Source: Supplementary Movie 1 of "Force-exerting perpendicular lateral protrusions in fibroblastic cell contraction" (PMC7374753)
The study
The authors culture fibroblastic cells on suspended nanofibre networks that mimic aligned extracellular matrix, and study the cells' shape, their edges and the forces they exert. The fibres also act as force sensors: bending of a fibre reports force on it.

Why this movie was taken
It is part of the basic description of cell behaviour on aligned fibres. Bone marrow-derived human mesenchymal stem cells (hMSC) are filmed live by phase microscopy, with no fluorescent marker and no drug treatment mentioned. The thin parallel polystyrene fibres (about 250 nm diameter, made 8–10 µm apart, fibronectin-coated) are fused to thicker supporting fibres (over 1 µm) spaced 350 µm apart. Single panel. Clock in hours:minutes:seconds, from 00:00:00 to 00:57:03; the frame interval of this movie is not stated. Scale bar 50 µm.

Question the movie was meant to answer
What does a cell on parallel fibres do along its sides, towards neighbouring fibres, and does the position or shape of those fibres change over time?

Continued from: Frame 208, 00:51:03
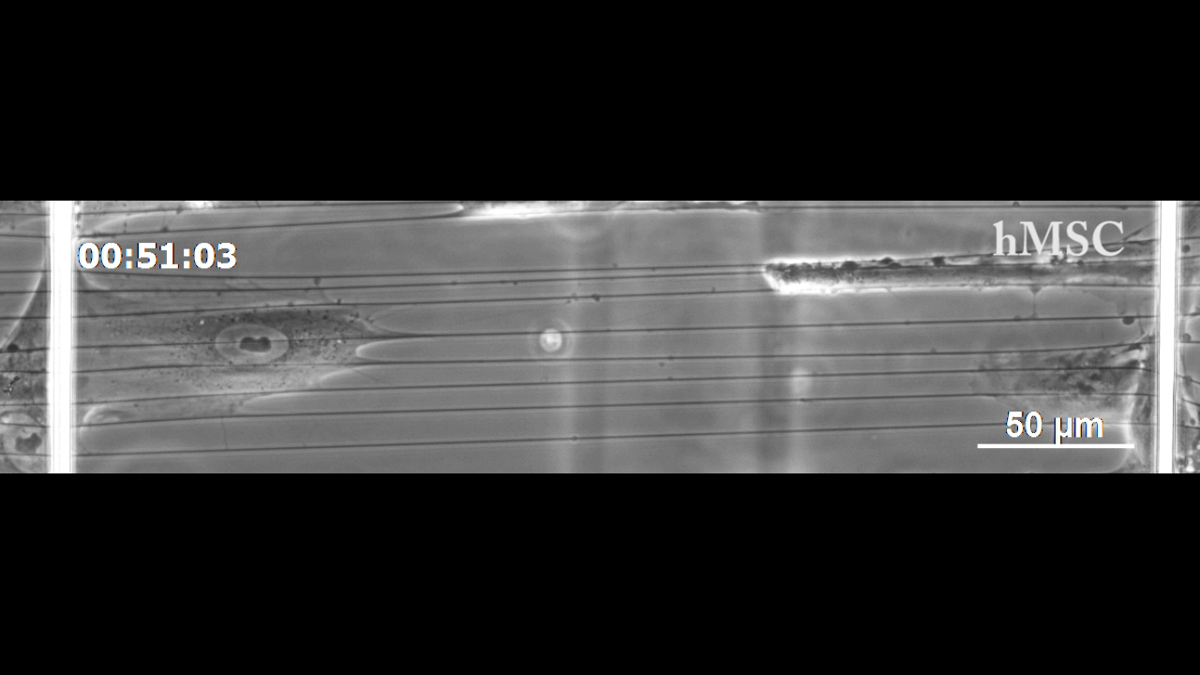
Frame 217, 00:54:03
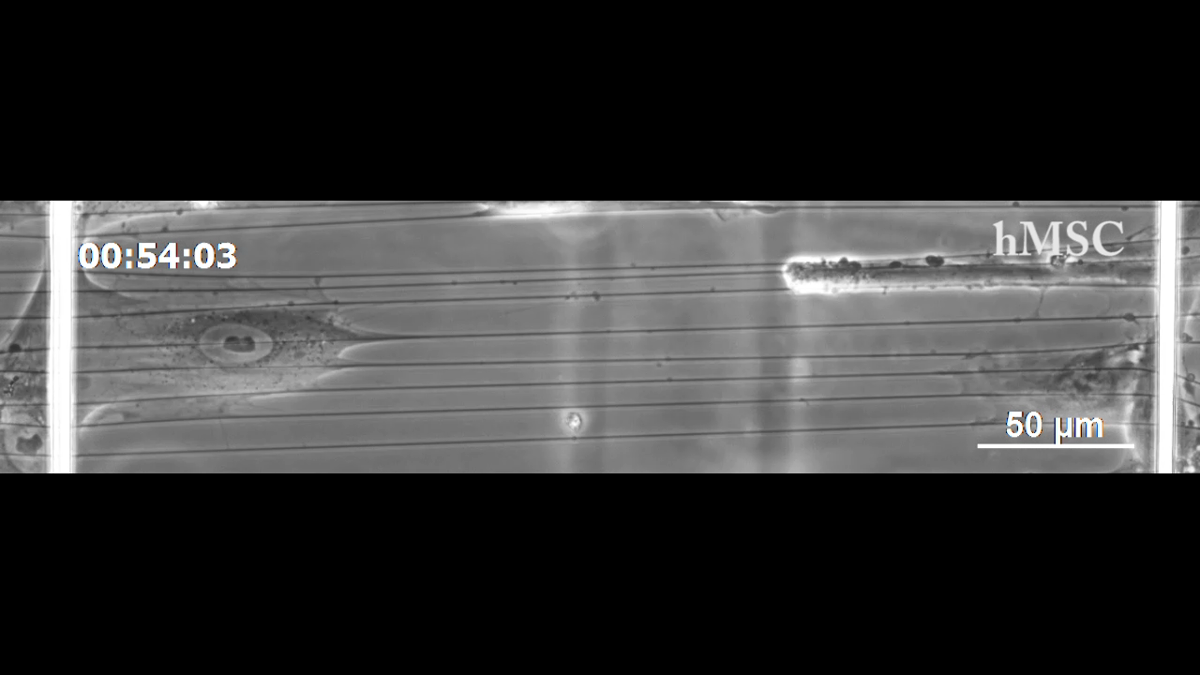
The cells keep sliding apart while their side contacts change faster than their bodies move. The migrating cell's nucleus advances about 5 µm, slightly faster than in recent steps. Its uppermost rear edge withdraws about 8 µm and the next about 6 µm, while the lowest hardly moves. The lowest edge led earlier, so this supports adhesions releasing in turn on different fibres, under shared actomyosin contraction. Its old thread below still persists.

The neighbour's rear retracts about 6 µm and rounds up. Its side thread has lost the triangular base on its flank, gained a broader foot on the next fibre and now curves instead of running straight. A second faint curved border lies about 20 µm nearer the support. The thread may have slackened, or the two may be the edges of separate contacts with a rounded opening between them. The fibre they reach shows no bend.

Beside the far support, the other cell's tips advance roughly 5 µm along its fibres, fitting the renewed ruffling. A cell at the upper field border retracts its rear about 8 µm and now shows a small spike on its flank, perhaps another lateral protrusion.

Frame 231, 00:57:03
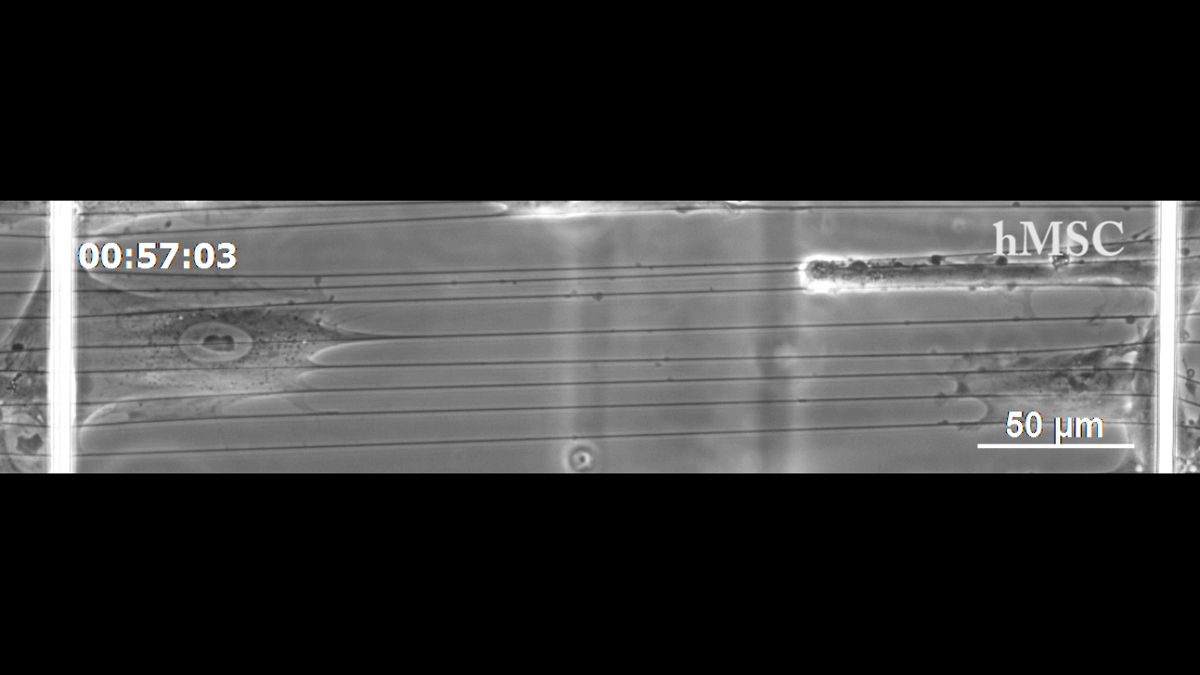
Migration outlasts the side spans the cells have made. The migrating cell's nucleus advances about 6 µm, while the middle rear edge withdraws roughly 9 µm and the upper one about 7 µm. The lower rear edge also pulls forward. Roughly 25–30 µm behind it, an oblique band now links the lower edge fibre to the fibre above, where nothing as broad was visible three minutes earlier. Cytoplasm may have refilled a retraction fibre left behind, though its source is not resolved.

The neighbour's rear retracts about 5 µm, slower than in most steps. Its side thread has filled out into a narrow band with a flared foot, and a second contact persists nearer the support with a rounded opening between them. The thread seems to have been reinforced rather than left slack.

Beside the far support, the other cell's ragged front now shows a clear, rounded border between two lower fibres, so cytoplasm spans them there; protrusion has probably given way to a tensed edge.

Over the hour, side spans formed, widened and detached within minutes. The first drew the free fibre about 4 µm inward and the second about 1 µm, and each time the fibre sprang back on release, so these spans are contractile even though they are temporary.

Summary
The stem cell migrates along aligned fibres, protruding ahead, retracting behind and repeatedly probing sideways. Its nucleus travelled about 95–100 µm in 57 minutes, more slowly in the second half. Actin-driven protrusion and actomyosin contraction probably powered this, while concave edges between fibres retracted unevenly as adhesions released. A neighbour's rear moved about 150 µm the opposite way.

A fine lateral thread, very faint at 00:00:00, became a continuous bridge by 00:09:03 and a curved-edged band about 6 µm wide by 00:15:03. It broadened to about 25 µm by 00:24:02, pinched to 7–9 µm by 00:30:03, and detached by 00:33:03. A second span, from a flap 45–50 µm farther ahead, bridged the gap by 00:33:03 and had collapsed to fine threads by 00:42:03. Both spans pulled the free fibre toward the cell while attached. The neighbour also sent out a side thread, without measurable bending of the fibre it reached. Side contacts thus formed, pulled and failed within minutes while the bodies kept moving.

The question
Answered yes on both counts. The cell extends side protrusions that cross to a neighbouring fibre, fill into tensed sheets and withdraw (00:09:03 to 00:33:03; best at 00:15:03, 00:24:02 and 00:30:03).

The free fibre moves with them. Straight under the thin thread, it bowed toward the cell by about 0.5 µm at 00:09:03, 2.4 µm at 00:15:03 and 4.2 µm at 00:21:03, always deepest at the span, while the gap shrank from about 14 to 6 µm. It eased as the sheet narrowed and was almost straight on release at 00:33:03. The second span bent it about 1.2 µm (00:36:03), and it sprang back by 00:42:03. This growth, position and recoil show contractile pulling through the span, not uneven spinning. The edge fibre gripped by the body also changes: bowed about 4.7 µm toward it at 00:00:00, it relaxes to about 1 µm by 00:57:03 as the body moves on. Force itself was not measured here, and no inhibitor was used, so actomyosin as the source is inferred.

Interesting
1. The pull grows as the span matures: almost no bend with a thread, about 4 µm with a broad sheet, about 1 µm with a narrow second span, and none with the leftover threads. Width may set the number of adhesions or the amount of contractile actin; the order is clear, the cause is not. Converting bends to forces across many spans, with myosin II or Arp2/3 inhibited, would test it.

2. The rear releases fibre by fibre: the lowest edge led around 00:39:03 to 00:48:03, the upper ones by 00:54:03, and the uppermost crept backward from 00:33:03 to 00:39:03. Adhesions may share load, each release shifting tension to the rest. The staggering is clear, the mechanism uncertain. Paxillin imaging with fibre tracking, or cutting one adhesion by laser, would test it.

3. Spans can thin to fine threads that last: one below the second span persists from 00:42:03 to the end, and the neighbour's thread seems to thin and refill more than once (00:42:03 to 00:57:03). Retained tethers could let cells rebuild contacts quickly. Confidence is moderate that threads persist and low that they refill. Membrane and actin labels at higher magnification would show continuity.

4. The two cells start side by side and separate along overlapping fibres. This could be contact inhibition of locomotion, or two daughters parting after division; both were already polarised, so confidence is low. Filming from before contact, and comparing isolated cells, would test it.

